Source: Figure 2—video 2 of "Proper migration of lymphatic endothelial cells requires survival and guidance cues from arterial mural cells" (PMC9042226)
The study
The authors image the trunk of living zebrafish embryos while lymphatic endothelial cells leave the horizontal myoseptum along arterial intersegmental vessels, and test whether mural cells on those arteries matter, by removing mural cells or blocking signalling.

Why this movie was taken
It is the mural cell ablation case; a companion movie shows a control ablation of adjacent tissue. At 57 hours post fertilization, a GFP-positive mural cell ahead of a migrating lymphatic sprout was destroyed with a two-photon laser (790 nm), then the region was filmed by confocal microscopy. Green is pdgfrb:GAL4FF; UAS:GFP (mural cells; the pdgfrb driver also marks some other tissue, including floor plate and hypochord). Grey/white is lyve1b:DsRed2 (lymphatic endothelial cells and veins). Single panel, no printed clock, scale bar or labels; the ablated site is not marked. The matching figure shows stills from 0 to 4.96 hours post ablation.

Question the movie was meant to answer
How do the lymphatic sprout and its surroundings behave in the hours after a nearby mural cell is ablated?

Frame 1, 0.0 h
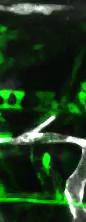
Lymphatic endothelial cells (LECs) are starting to leave the horizontal myoseptum, their temporary station midway up the trunk. A lyve1b:DsRed2-positive strand lies along the myoseptum, joined on one side to a vessel running ventrally, probably the venous route the cells came up. From this strand the LECs send a single straight, unbranched process obliquely dorsally. The pdgfrb reporter gives landmarks: box-like cells dorsal to the sprout are probably floor plate, the thin ventral line probably hypochord, and the compact oval cell below the myoseptum is probably a mural cell on the ventral part of an artery.

In zebrafish, LECs normally leave the myoseptum along arterial intersegmental vessels, which supply guidance and growth cues such as Cxcl12 and Vegfc. Mural cells wrap these arteries and could add cues of their own. The artery is unlabelled here, so its path must be inferred; the sprout's straightness suggests it is following such a track.

The experiment asks whether the sprout still advances once the mural cell ahead is destroyed. No bright mural cell body sits at the sprout tip, only faint, diffuse GFP. Farther dorsal, beyond the floor plate and roughly along the sprout's expected route, runs a thin, faint pdgfrb-positive strand. It could be a mural cell on the artery, perhaps the damaged target itself, or a weakly expressing neighbour. The sprout looks intact and extended, so this is the baseline against which advance, stalling or retraction can be judged.

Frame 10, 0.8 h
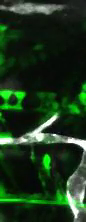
The LEC sprout survives the first hour after ablation, probes ahead and advances a little. At about 0.4 to 0.6 h its tip tapers and puts out a fine, faint lyve1b:DsRed2-positive extension along the same oblique path, probably a filopodium-like probe. By 0.8 h the blunt tip fills in behind the probe and moves forward by a little under a tenth of the sprout's starting length. The leading cell is therefore still sampling its surroundings, but so small a gain doesn't yet show that the cell body is migrating.

At the sprout's base, the LEC material rearranges more clearly: an elongated bright mass draws into a compact, rounded one beside the shaft. A cell body may be repositioning there, or rounding up, but no division is visible.

Ahead of the sprout, the faint GFP-positive strand dorsal to the floor plate largely vanishes within about 20 minutes, in one step between consecutive time points. The floor plate, the neighbouring pdgfrb-positive cells and the ventral presumed mural cell keep their signal, so a focus shift is unlikely. A damaged mural cell losing its cytoplasmic GFP as it dies would explain this, although the target is unmarked and that identity is a guess. No new mural cell body appears.

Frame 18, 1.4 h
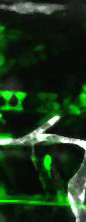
The LEC sprout now pauses and reorganises internally. Measured against the pdgfrb-positive cells beside the floor plate, its tip keeps the ground it had gained and edges forward only slightly, with no sign of pulling back. The fine probe is no longer visible; the blunt end has filled most of the way toward where it reached, so that probing gave a small gain without starting sustained advance.

The shaft stays evenly filled until about 1.2 h. Its proximal part then dims quickly, while lyve1b:DsRed2 remains concentrated in a short segment at the tip. The leading cell's cytoplasm may be shifting distally, or the link behind it may be thinning; a small focus change could add to the effect. A faint connection to the myoseptal strand remains, so there is no evidence that the cell has detached.

The rounded mass at the base merges with the shaft's foot and spreads along the strand, without visible division, which favours repositioning over mitotic rounding. The ventral presumed mural cell stays put, and no replacement appears ahead of the tip.

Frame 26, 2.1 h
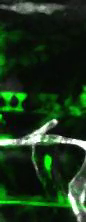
The dorsal LEC sprout has moved from stalling to slow retraction, while a second process grows more prominent ventrally. The dorsal tip holds until about 1.7 h, then slips back along its own path and stays blunt, with no new probe. The lyve1b:DsRed2-rich segment at the tip shrinks as the proximal shaft refills and the bright mass beside it gathers at the sprout's foot. Cytoplasm is therefore probably returning toward the myoseptum, and the refilled shaft argues against the thinning link I suggested earlier.

From the same junction, a thin lyve1b:DsRed2-positive strand, already present at 1.4 h, becomes brighter and traceable farther toward the hypochord. It follows a faint pdgfrb-positive line near the surviving ventral mural cell. LECs may be extending along a still-supported arterial track, although better filling or focus of an existing process is possible.

Retraction fits loss of a mural cell-derived cue, but ordinary fluctuation or laser damage could also cause it; the control ablation is needed to separate these.

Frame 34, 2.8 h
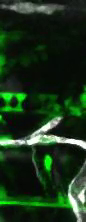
The dorsal LEC sprout reverses its retraction and begins to re-extend. From about 2.4 h its blunt end tapers into a short, faint point, and by 2.8 h the tip has regained the reach it had before pulling back, along the same oblique path. The lyve1b:DsRed2-rich mass at the sprout's foot splits: one part moves up the shaft as a compact block behind the dimmer tip, while the proximal shaft thins and the other part stays in the myoseptal strand. The leading cell's body or bulk cytoplasm is probably following its tip, with no clear detachment or division.

The earlier pull-back therefore now looks like fluctuation rather than sustained retraction, so it is weak evidence for a lost mural cue. This gain is also too small to show resumed migration.

The ventral process dims near its root, but its far end reaches slightly farther toward the hypochord along the faint pdgfrb-positive line. Its front has moved stepwise since about 1.5 h, lengthening the visible process by about half, which favours real extension over a simple change in focus. A pdgfrb-positive patch beside the junction stands out as overlying DsRed2 shifts, so it is probably an overlapping cell rather than a new mural cell. No replacement appears ahead of the tip.

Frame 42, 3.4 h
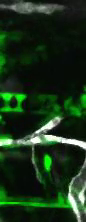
The dorsal LEC sprout has stalled again, but it probes while it stalls. Its brief re-extension stops and the blunt tip holds just short of the floor plate. At about 3.1 to 3.3 h a hair-thin lyve1b:DsRed2-positive extension, about as long as the first-hour probe, reaches from the tip toward pdgfrb-positive cells beside the floor plate; by 3.4 h it has shortened to a faint stub, and the tip has gained nothing lasting. The lyve1b:DsRed2-rich block stays in the mid-shaft behind a dimmer tip, while the shaft's foot becomes thin and patchy. The leading cell's bulk has therefore probably stayed forward without the tip advancing, although the base remains connected to the strand.

Redistribution is livelier within the myoseptum. The pdgfrb-positive patch is most exposed around 3.0 h, then DsRed2 covers it quickly from about 3.1 h, leaving only a narrow gap by 3.4 h as the strand on the other side of the junction dims. LEC cytoplasm or cell bodies are probably sliding along the strand, which supports the patch being an overlapping cell.

The ventral process brightens with little further lengthening. The ventral mural cell persists, and no replacement appears ahead of the sprout. Prolonged stalling fits a lost mural cue, but doesn't establish one.

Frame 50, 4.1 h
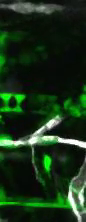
The dorsal LEC sprout remains stalled while its contents keep moving. Its blunt tip stays just short of the floor plate with no clear gain; only a short, faint stub of its last probe lingers at the end. From about 3.7 h, the single lyve1b:DsRed2-rich block separates into a distal part, which shifts slightly toward the tip, and a smaller proximal part at the shaft's foot. The proximal part lengthens up the shaft by 4.1 h, refilling the previously patchy base. Cytoplasm is probably flowing forward in the leading cell, or a second LEC may be entering behind it; without a nuclear marker these can't be separated, and no division is visible.

In the myoseptum, DsRed2 clears from the pdgfrb-positive patch from about 3.7 h, and the strand on the other side of the junction brightens by 4.1 h. This reverses the earlier shift, so the LECs appear to shuttle material along the strand rather than commit it to the sprout.

The ventral process thins without lengthening. The ventral mural cell persists, and no replacement appears ahead of the tip. The sprout's continued activity argues against gross laser injury, but not against subtler damage.

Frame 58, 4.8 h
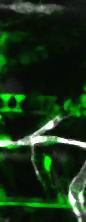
The dorsal LEC sprout ends the interval still stalled, but it is probing again. Its main tip gains almost no ground through 4.7 h; then at 4.8 h it narrows and a hair-thin lyve1b:DsRed2-positive extension, longer than either earlier probe, reaches toward pdgfrb-positive cells beside the floor plate. One of these, dim when the experiment began, has become more compact and brighter in the last hour or so; it was already there, so it isn't a newly arrived mural cell. The extension is probably another filopodium. It is clear only in the latest frame, and neither earlier probe led to sustained advance, so it is not yet renewed migration.

Behind the tip, the proximal DsRed2-rich part extends up the shaft until it links with the distal part by about 4.5 h. The shaft then slims, leaving a compact distal swelling, probably the leading cell's body. This gives no support to a second LEC entering. DsRed2 again spreads from the junction over the pdgfrb-positive patch, so material still shuttles along the myoseptum.

The ventral process shows brighter beads without clear growth, and no replacement mural cell appears ahead. Nearly five hours of motile but unproductive behaviour fits a missing local cue; the control must exclude laser effects.

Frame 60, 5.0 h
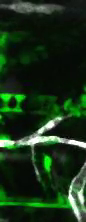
The stalled dorsal LEC sprout keeps its new probe to the end of the recording and pushes material toward it, but gains very little ground. The fine lyve1b:DsRed2-positive extension persists and still reaches the pdgfrb-positive cells beside the floor plate, so it wasn't a single-frame flicker. At 5.0 h the blunt tip behind it fills and edges slightly forward, probably as cytoplasm enters the leading edge.

The compact distal swelling lengthens, and a separate proximal block reappears above a dim foot. This reopens the possibility of a second LEC, although repeated merging and separating also fits uneven cytoplasm within one cell. In the myoseptum, DsRed2 covers more of the pdgfrb-positive patch while the strand beyond it dims, another shift along the strand. The ventral process keeps its brighter distal part and its reach, without clear growth.

No replacement mural cell is visible ahead. Over five hours the LECs remained connected, motile and exploratory, yet the tip's net dorsal advance is only about a fifth of the sprout's starting length. That fits loss of local mural support, but this movie alone cannot separate it from laser effects or natural pausing.

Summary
Lymphatic endothelial cells (LECs) pause at the horizontal myoseptum. From other zebrafish work, they then leave along arterial intersegmental vessels, using cues such as Cxcl12 and Vegfc; mural cells on these arteries could add support. The artery here is unlabelled, so the sprout's track is inferred.

At 0 h an intact LEC sprout already points dorsally from the myoseptal strand, and a faint pdgfrb-positive strand runs farther dorsal, beyond the floor plate. That strand largely vanishes within about 20 minutes, while neighbouring pdgfrb-positive cells keep their signal. The sprout probes at 0.4 to 0.6 h, gains a little ground and holds it at 1.4 h. The tip slips back from about 1.7 to 2.1 h, regains its reach by 2.8 h, then holds just short of the floor plate until 4.7 h. A second fine probe shows at 3.1 to 3.3 h and shrinks to a stub; a third, the longest, appears at 4.8 h and persists to 5.0 h, with only a slight gain by the blunt tip.

Meanwhile lyve1b:DsRed2 repeatedly redistributes within the shaft and strand. The sprout stays attached, and no division, detachment or replacement mural cell is visible. The LECs are therefore motile and exploratory, but make little net progress.

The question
The movie answers partly. It shows clearly how the sprout behaves: after ablation it fluctuates, probes and largely stalls for five hours, with a net dorsal gain of only about a fifth of its starting length. Among the surroundings, the ventral presumed mural cell, floor plate and hypochord persist, and no new mural cell body appears ahead. The early loss of the dorsal GFP-positive strand (0.0 to 0.3 h) is the best candidate for the ablated cell dying, but the target is unmarked.

In the companion control movie, the sprout keeps moving along a path flanked by surviving mural cells and reaches the dorsal trunk in about three hours, several times the distance covered here. That supports a real deficit. It is one embryo, though, and its sprout had already passed farther dorsally and was touching mural cells at the start. Two further companion movies, with transmitted light, appear to show the same two embryos under the opposite captions, so the labels need checking with the authors. This movie still doesn't show the cause: natural pausing or subtle laser damage could look similar, and there is no pre-ablation frame or arterial label.

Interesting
1. A thin LEC process runs ventrally from the junction, beside the surviving mural cell. Its front moves toward the hypochord from about 1.5 to 2.5 h, lengthening it by about half, then holds. LECs can migrate ventrally or dorsally from the myoseptum [PMC8205915], and these may favour a still-supported track. Extension is fairly certain, although filling of an existing process could contribute; the reason is a guess. An arterial reporter, with ablation of the ventral mural cell, would test this.

2. DsRed2-rich material shifts within the stalled sprout and along the strand, covering and exposing a pdgfrb-positive patch (exposed at 3.0 h, more covered at 3.3 h and again at 5.0 h). Motility may be uncoupled from advance. The redistribution is fairly certain; whether cytoplasm or whole cells move is not. A nuclear and membrane LEC reporter would tell.

3. The second and third probes (3.1 to 3.3 h, 4.8 to 5.0 h) point toward pdgfrb-positive cells beside the floor plate, one of which becomes brighter and more compact over the last hour or so. The LEC may be sensing an alternative cue source, or simply following the artery. The probes are reasonably certain, their target is not. Longer imaging with an arterial label, ablation of those cells, and Cxcl12 or Vegfc reporters could distinguish these.

